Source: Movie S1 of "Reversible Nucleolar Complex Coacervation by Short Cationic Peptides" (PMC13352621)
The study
The authors design short, positively charged, arginine-containing peptides and test whether they form complex coacervates (condensates formed by oppositely charged partners) with polyanions such as ATP or RNA, first in the test tube and then in cultured human A549 cells.

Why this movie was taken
It belongs to the cell-free part of the work; no cells are filmed. The peptide Fmoc-R3TPP is mixed with polyuridylic acid (polyU, an RNA mimic) in DPBS buffer, pH 7.4, and imaged by confocal microscopy in an in-house-built microreactor. The matching figure panel uses 230 µM Fmoc-R3TPP, 20 µM coumarin-labelled peptide (Coum-R3TPP) and 1 mM polyU; the movie is presumably the same. Cyan is presumably the coumarin fluorescence, showing where labelled peptide is; polyU is not labelled. Single panel. Scale bar 20 µm. Frame interval and total duration are not given, and no clock is printed.

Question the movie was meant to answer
How is the fluorescent peptide material distributed in the mixture, and does its number, size, shape or position change over time?

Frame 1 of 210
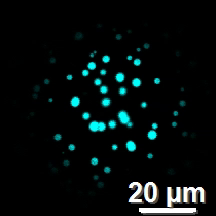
The peptide and the RNA mimic have already separated from the buffer into peptide-rich condensates: dozens of compact, mostly round bodies, roughly 1–3.5 µm across, stand out against a nearly dark surrounding solution. Fmoc-R3TPP presumably carries positive charge on its three arginines and on a triphenylphosphonium group, while polyU carries a negative phosphate on every nucleotide. In such mixtures, ion pairing and the release of small counterions drive complex coacervation, and arginine and the aromatic Fmoc group probably add stacking contacts with uracil. Coumarin reports the peptide only, so polyU's presence inside the bodies is inferred.

The round outlines suggest liquid droplets shaped by surface tension, but a still frame cannot prove fluidity. Two close pairs near the centre are more informative: one forms a dumbbell with a visible neck, the other an elongated body. They could be droplets caught merging, droplets merely touching, or stuck gel-like particles. The movie can test this: liquid pairs should relax into single larger spheres, leaving fewer droplets, whereas arrested ones should keep their necks. Dimmer droplets toward the periphery probably reflect uneven illumination or focus, and the central ones look saturated, so brightness is a poor guide to peptide concentration here.

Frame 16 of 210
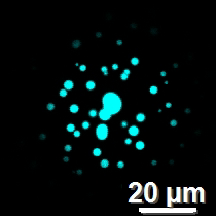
The condensate population has coarsened. A body about 7 µm across, joined to a lobe of about 4 µm, now sits at the centre of the field, where the largest single droplets were about 3.5 µm before. If roughly spherical, the large part holds the volume of about eight or more of those droplets, so it probably grew by repeated coalescence, which lowers total interfacial area. Its rounded outline and broad junction with the lobe suggest another fusion under way, and the smooth oval below it, about 4 by 6 µm, may be a pair at a later stage of relaxing. Saturation could, however, hide a boundary between droplets that merely overlap.

No merger was caught: the movie holds one still image and then jumps to the next, so the lack of motion before the jump is not droplet behaviour. The small droplets share no common shift across the jump, which argues against uniform drift; each probably moved on its own, in a complex flow, or was replaced from another depth. About thirty clear droplets remain, as before, so the large body was not built only from droplets seen earlier in this plane and could have sunk into it already formed. The two earlier pairs cannot be traced, and that test stays open.

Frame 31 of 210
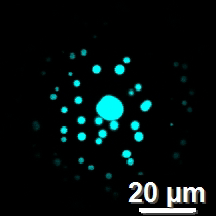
Coalescence appears to be feeding one dominant condensate. The central body and its lobe have given way to a single, nearly round body about 9–9.5 µm across, and the oval below is no longer separate. Because the largest body stays near the same place while smaller droplets rearrange, it is probably the same condensate. Loss of the neck favours liquid material that surface tension can round up, and the slight shoulder on its upper edge suggests incomplete relaxation.

As spheres, body, lobe and oval would supply only about two-thirds of the new volume. Additional droplets probably joined, unless the condensate is flattened or cut nearer its widest plane. Two droplets of about 2.5–3 µm now lie against its lower edge but keep distinct outlines, so contact need not mean immediate fusion.

This is again one still replaced by the next, so the merger itself was not seen. Between 25 and 30 clear small droplets remain, only slightly fewer than before, which is less than the growth of the large body would require if it fed on this plane alone.

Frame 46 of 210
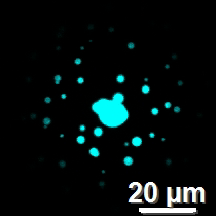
The dominant condensate is apparently still taking in neighbours, and has gone from nearly round back to lobed. It now spans about 12–13 µm: a main part roughly 10 µm across carries a broad-based lobe on one side and, on another, a rounded lobe of about 4 µm joined by a narrower neck. These look like two fusions at different stages, since in a liquid the neck widens as surface tension pulls a newcomer in. Losing roundness need not mean stiffening, because fresh partners may arrive faster than the large body can relax. Partial adhesion or optical overlap could look similar until the lobes are seen to smooth out.

The two droplets that touched its lower edge are no longer in contact. They may have fused or drifted off; the abrupt rearrangement prevents tracing them. Somewhat fewer bright small droplets surround the condensate, as coalescence would predict, but drift in and out of focus could also cause this.

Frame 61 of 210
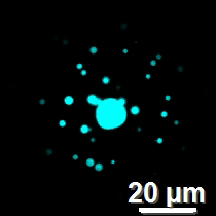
The dominant condensate has probably absorbed most of the material in its earlier lobes, which supports the liquid reading. The broad lobe has gone, and the main body is rounder and slightly larger, about 10.5–11 µm across. The 4 µm side lobe has given way to a smaller bump in nearly the same direction, which could be that droplet being drawn in or a new, smaller arrival.

A new arm about 5 µm long, with a rounded head and a narrower stretch toward the main body, is probably one or two droplets just joining, since surface tension would be expected to pull the old lobe in rather than stretch it out. Adhesion or overlap in depth remains possible for this arm.

The surrounding droplets are again rearranged, and somewhat fewer are visible. That fits continued capture by the large body, although loss from the focal plane would look the same. The droplet pair below, about 3 and 2.5 µm across, still has separate outlines.

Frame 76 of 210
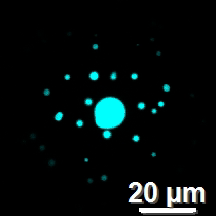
The dominant condensate has rounded up again: the arm and the small bump are gone, leaving a nearly smooth body about 11 µm across. This second cycle of lobes appearing and then disappearing strengthens the case for a liquid interior, in which surface tension pulls newcomers in, and weakens the idea of permanently stuck particles. The body is barely wider, but that is no argument against fusion: an arm and bump this small would add only about 0.2 µm to its diameter, close to what can be measured here.

Detachment remains an alternative for the arm. A droplet of about 2.5 µm now sits, separated by a gap, near where the arm's head was, although it is smaller than that head. The slightly flattened lower side may mark incomplete relaxation after another merger.

Just below, a droplet of nearly 3 µm lies very close but still separate, a possible next partner. The number of small droplets is roughly unchanged, so capture may be slowing or newcomers may be drifting into focus.

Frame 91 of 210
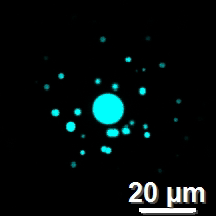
The dominant condensate has finished relaxing. The flattened lower side is gone and the outline is now almost perfectly circular, about 11 µm across in both directions. Because its size is essentially unchanged, this looks like surface tension rounding up material already inside, which adds to the evidence for a liquid interior. A newly absorbed 3 µm droplet would widen it by less than 0.1 µm, so a small capture cannot be excluded; the droplet that sat just below can no longer be identified.

Pairing now shows among the smaller droplets. One pair of roughly 2 µm droplets keeps a clear notch, while a body of about 4.5 by 3 µm has a smoother oval outline, possibly a later stage of fusion. Small liquid pairs should relax faster than large ones, so the notched pair has probably only just met, or is touching or overlapping without merging. Droplet motion during scanning could also stretch the oval.

Small droplets are no fewer, so net depletion has apparently stalled or drift is resupplying the focal plane.

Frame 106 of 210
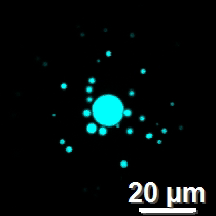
The dominant condensate appears to be between mergers, but possible partners have gathered around it. Its diameter is still about 11 µm and its outline nearly circular, so there is no measurable net growth. Four droplets of about 2.5–3.7 µm now lie against or within about 1 µm of its lower half, where it had a mostly clear margin before. The one on its right flank seems to touch it but keeps a sharp notch. In a liquid, fusion can start only once the thin buffer film between two surfaces drains, and residual surface charge could slow that, so this may be a contact awaiting fusion, or simple overlap in depth.

What brought the droplets close is unclear; drift, flow or chance would all do. The notched pair and the oval are no longer recognisable. The 3.7 µm round droplet could be the oval after relaxing, but a droplet nearly that size was already present, so this is not evidence of fusion. The visible number of small droplets has changed little.

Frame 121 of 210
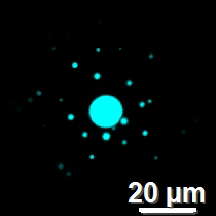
The dominant condensate has probably absorbed some of the droplets gathered around it. The 3.7 µm droplet beside it and those along its left flank are no longer there, and only about two-thirds as many bright small droplets remain in view. The condensate is slightly wider, about 11.2–11.5 µm, and still nearly circular. Fusing all four former neighbours would add only about 0.3 µm, so this fits capture followed by complete rounding, although the gain is close to the measurement limit and a faint rim makes the edge uncertain. The missing droplets could also have drifted away or out of focus, since all the positions have changed again.

A droplet of about 2.7 µm lies against the lower right flank with a sharp notch. If it is the earlier contact, it has shifted along the surface without fusing, which would suggest slow drainage of the buffer film or separation in depth. It could equally be a new arrival.

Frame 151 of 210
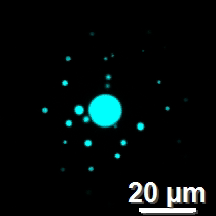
The dominant condensate did not measurably grow over this interval. Its outline is still nearly circular and its width matches the last frame within error, so it has stayed in the low-energy shape expected of a relaxed liquid. The 2.7 µm droplet on its lower right flank is gone without leaving a lobe. Fusion would add only about 0.05 µm to the diameter, so capture and detachment cannot be told apart.

Coarsening may be continuing among the smaller droplets. The largest is now about 3.4 µm across, beside the condensate's left flank, where the largest satellite was about 2.8 µm before. Two droplets of about 2.7 µm would produce that size by fusing, but it could also have drifted into focus. Two slightly oval droplets are possible unfinished mergers, or were stretched by motion during scanning.

The number of small droplets is roughly stable, so the earlier drop has not continued. With fewer partners left, encounters have probably become rarer.

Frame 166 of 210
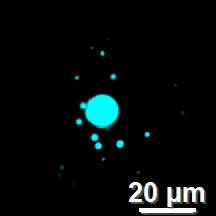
The satellite population has probably thinned again: about ten small droplets remain clearly bright, against roughly seventeen before. Because they now lie in a different arrangement, capture by the dominant condensate cannot be separated from loss out of focus. The condensate is still nearly circular and perhaps slightly wider, about 11.7 µm against 11.4 µm. That is the direction expected from capture, but the gain is close to the measurement limit, and fusion with the missing 3.4 µm droplet from its left flank would by itself add only about 0.1 µm.

A droplet of about 2.4 µm now meets that flank, with notches still visible at the junction. It may be at the start of fusion, held off by a thin buffer film, or overlapping in depth.

The two oval droplets are no longer recognisable, and the larger satellites are round, about 2.5–2.7 µm. The ovals could have relaxed, as liquid would, but they cannot be traced. Two of these round droplets lie close together without joining, so fusion between small droplets remains unproven here.

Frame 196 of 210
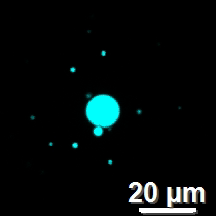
Two routes of coarsening probably operated here. The dominant condensate appears to have captured at least one neighbour: the two droplets by its left flank vanished, a shallow bump briefly appeared low on that side, and the outline then became nearly circular again. A bump that smooths away is what surface tension does to liquid. The diameter stays at about 11.7–11.8 µm, as expected, since a 2.4 µm droplet would add only about 0.03 µm.

The satellites now give their best hint of fusing with each other. Below the condensate, two droplets of about 2.5 and 2.7 µm came into near contact, and a single round droplet of about 3.2 µm then lay close by. Their combined volume predicts about 3.3 µm, but the merger was not caught and another droplet could have taken their place.

That droplet now touches the condensate's underside but keeps its own round outline, with notches and a dimmer junction, as earlier contacts did. It is a possible next partner that has not visibly fused. Only about six or seven bright satellites remain, although drift out of focus may contribute to the loss.

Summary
Fmoc-R3TPP and polyU probably condense because cationic peptide pairs with RNA phosphates and releases small counterions. Coumarin reports only the peptide, so polyU inside the droplets is inferred. At frame 1, dozens of peptide-rich droplets, about 1–3.5 µm across, were already present. By frame 16 a lobed body of about 7 µm had appeared, and by frame 31 a nearly round one of 9–9.5 µm. It became lobed again at frame 46, then rounded by frames 76–91 at about 11 µm. That cycle is best explained by droplets joining a liquid body that surface tension then rounds, lowering interfacial area. Growth then slowed: the condensate was about 11.4 µm at frame 121 and 11.7 µm at frame 196, when only six or seven bright satellites remained. A droplet of about 3.2 µm then touched its underside, still with a notched junction. The movie is fourteen still images, each held for 15 frames, so the mergers fell between images, and with no clock, rates cannot be given.

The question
The movie answers it partly. Labelled peptide is concentrated in discrete, mostly round droplets within a nearly dark solution, though saturation prevents measuring how strongly. Visible number falls from dozens (frame 1) to six or seven bright satellites (frame 196), while one condensate grows to nearly 12 µm, mostly by frame 76. Shape alternates between lobed (frames 16, 46, 61) and round (frames 31, 91, 121, 196). Small droplets take up new positions in every image without a common shift, while the condensate stays within about 4 µm of where it appeared. Coalescence of liquid droplets is the best explanation. However, no merger was followed from contact to rounding, and movement out of focus may account for some of the losses.

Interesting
The final condensate, if spherical, holds roughly three times the volume of the bright droplets visible at frame 1, so most early growth was probably fed from other depths, although flattening or uptake of dissolved peptide could contribute. Later growth differs: from frame 76 to 196 the condensate gained roughly 140 µm³ and the visible satellites lost roughly 50–110 µm³, so they could have supplied much of it. I am moderately confident; timed z-stacks would give the volume balance.

Droplets repeatedly touched the condensate with notched junctions (frames 106, 121, 166 and 196). Surface charge may slow drainage of the buffer film, but overlap in depth is equally possible. My confidence is low. Fast three-dimensional imaging at varied salt and peptide:polyU ratios, with zeta potential measurements, would test this.

Late satellites are mostly smaller than the early droplets (median about 1.5 against 2.2 µm). Larger ones may be captured preferentially, or small ones may shrink by Ostwald ripening, in which peptide dissolves from small droplets and joins the large one; complex coacervates in general are prone to both ripening and coalescence (PMC13001102). The size trend is fairly clear, but its cause is not. Tracking isolated droplets for shrinkage, and mixing two differently labelled droplet populations, would separate these routes.

